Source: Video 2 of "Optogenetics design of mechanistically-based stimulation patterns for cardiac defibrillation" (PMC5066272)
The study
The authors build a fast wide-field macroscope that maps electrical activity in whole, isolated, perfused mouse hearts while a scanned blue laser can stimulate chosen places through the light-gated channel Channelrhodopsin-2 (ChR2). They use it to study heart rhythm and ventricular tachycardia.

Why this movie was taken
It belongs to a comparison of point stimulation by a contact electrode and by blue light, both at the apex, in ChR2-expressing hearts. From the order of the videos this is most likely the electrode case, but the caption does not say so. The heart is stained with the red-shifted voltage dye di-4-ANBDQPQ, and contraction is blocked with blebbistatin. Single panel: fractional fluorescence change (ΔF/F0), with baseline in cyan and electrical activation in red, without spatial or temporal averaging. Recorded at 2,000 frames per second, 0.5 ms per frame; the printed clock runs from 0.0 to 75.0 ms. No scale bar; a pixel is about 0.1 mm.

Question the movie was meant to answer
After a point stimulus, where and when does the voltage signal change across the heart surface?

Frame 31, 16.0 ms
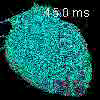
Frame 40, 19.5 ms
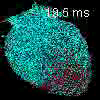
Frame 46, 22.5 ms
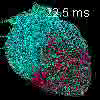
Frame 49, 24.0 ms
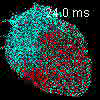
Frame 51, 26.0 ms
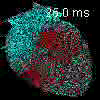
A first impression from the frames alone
Recovery order appears inverted, beyond what simple electrotonic equalization predicts. Seen: the apex is the first muscle to form an activated patch (15.0 ms) and the basal lateral wall is the last to fire (about 28 to 30 ms). Around 53.5 to 57.5 ms the last-fired wall already looks nearer baseline, while activated-looking points persist over the apical and opposite lateral half. Regional averages in the notes put half-recovery at about 42 ms in the late wall and about 46 ms at the apex. Inference: muscle firing about 12 ms later has its depolarization shortened by about 16 ms, so the slope of duration against activation time is steeper than -1. In uniform coupled muscle, electrotonic current should shorten late action potentials but normally not reverse the recovery order. The excess could come from intrinsic regional differences in potassium current, extra shortening where the wave ends, or local prolongation at the stimulus site, including ChR2 current if this is really the light case. A companion apex-to-base recording reportedly shows the same pattern, which argues against a one-off error. Main caution: the late wall has a taller early spike, so half of its own peak is reached sooner, and the colour map and compression are not linear.

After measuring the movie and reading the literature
Tip-paced mouse heart recovers almost all together
In two single-beat movies of what appears to be one mouse heart paced at its tip, the muscle that fires first stays active longer than the muscle that fires last, so the visible surface recovers at nearly the same time; a true reversal of recovery order is not established, and a similar effect is already published for rat hearts.

What speaks against the finding comes first. The reversed recovery order is seen in one of two apex-paced movies and depends on processing. The gradient beneath it is absent in one of three point-paced movies. Cause is untested.

The supplement identifies this as the electrode-at-apex beat. S1 (natural beat) and S3 (light at apex) share its outline (overlap above 0.99), so I treat them as one heart, by inference. S6 and S9 have different outlines.

The apex fires first and the basal left wall about 10 ms later. As displayed, early tiles half-recover 4.0 ms after late tiles, as the first reader noted. But early tiles stay further from baseline at the end and have smaller spikes. Linear drift correction leaves 0.8 ms at 50% recovery, indistinguishable from zero, and 2.6 ms at 70%. Scaling to each tile's own natural-beat spike brings both recovery slopes to about zero; both corrections together make late tiles half-recover later. S3 has no reversal at half recovery. Near-simultaneous recovery is therefore seen; reversal is not established.

The sturdier result is that duration falls with firing time. In S2 and S3 the slope is negative in 8 of 8 marker and correction combinations each, every block-bootstrap interval below zero, but its size ranges from -0.61 to -1.54. The reader's 'steeper than -1' is thus a processing-dependent number. In S2 the late tiles are shorter than in the natural beat in 10 of 10 tiles under every correction; the early tiles are longer in 10 of 10 uncorrected but only 7 of 10 fully corrected. The same tiles in the natural beat are flat at half recovery (19.5 vs 19.4 ms), though that beat spreads over only about 5 ms and its 70% slope is too uncertain to be a strong control.

A fixed regional potassium-current gradient and ChR2 current are therefore poor explanations for S2. Sideways crosstalk is 1-3% and synthetic display clipping creates no gradient. Depth averaging and pacing rate remain open.

Best explanation, by inference: electrotonic modulation by the activation sequence. Rat hearts show slopes of -1.03 +/- 0.59 and homogeneous recovery, so the reader's premise that such slopes exceed ordinary coupling is unsafe. My uniform 1D cable reached only -0.43, which does not support full compensation in so simple a tissue. S6 shows no gradient (+0.26 raw, -0.18 corrected).

The paper's Figs. 1-4, the supplement text and Figs. S1-S2 present activation, VT and capture, not recovery. What remains new is one mouse example of a known effect. Raw repeated beats with basal pacing would decide.

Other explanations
1) Fixed regional K-current difference: against it, S1 same tiles 19.5 vs 19.4 ms D50 (31.2 vs 28.6 D70, 28.7 vs 28.0 after drift correction). About 5% as sole cause.
2) ChR2 current: S2 is the electrode case. Below 3% as the cause in S2; it may add in S3.
3) Drift and unequal spike height: account for most or all of the reversal (about 75% for that part). They steepen but do not create the duration gradient (8 of 8 combinations stay negative in each movie).
4) Display clipping or sideways blur: synthetic test negative, crosstalk 1-3%; about 5%. Depth averaging over later-firing deep layers is untested; about 10%.
5) Pacing rate or stimulus current: rate is not stated for S2. Opposite changes at the two ends argue against a uniform rate effect; a regional rate response is untested. About 10%.
6) Extra shortening at wave end: part of the electrotonic account and, after both corrections, the larger part in S2; not separable here.

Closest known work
Nearest, opened: PMC3792354. Rat whole-heart optical mapping: AT-APD80 slope -1.03 +/- 0.59, longest APD at the pacing site (58.4 ms), shortest near the latest site (35.7 ms), homogeneous recovery. Same pattern and comparable slope; different species. What is left as new is only a mouse example in one view with sinus, electrode and light beats. It cites Sampson and Henriquez 2005, a small-heart simulation including mouse (not opened).
PMC7953022, opened: mouse, including apical pacing; 20% repolarization follows activation, 80% repolarization differs between ventricles. No AT-APD slope in passages read.
PMC8490461, opened: mouse panoramic mapping; sinus APD70 tends to be longest at the first LV site. Same direction.
PMC6117584, opened: mouse all-optical platform; no repolarization mapping in passages read.

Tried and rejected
Drift correction, three smoothing widths, bootstrap over tiles and 20-px blocks, sinus-peak scaling: R50 reversal not robust; R70 reversal survives drift correction but not sinus scaling. Crosstalk and synthetic clipping: too small. 1D uniform cable: right sign, slopes -0.05 to -0.43, too shallow; toy model without 3D geometry. S6 as a repeat: negative. S9 as a reversed-sequence control: tiles early in S2 have short durations there (13.9 vs 28.1 ms), but slopes run -0.58 to -1.40 with three of four intervals including 0, and broad ChR2 light confounds it. Absolute colour thresholds depend on regional gain. My earlier draft's 'two-fold' and 'equally for electrode and light' are withdrawn. Literature searches 17, 18, 22, 23, 26-28 and 33 found no mouse paper with this exact comparison; they cover openly licensed titles and abstracts only.

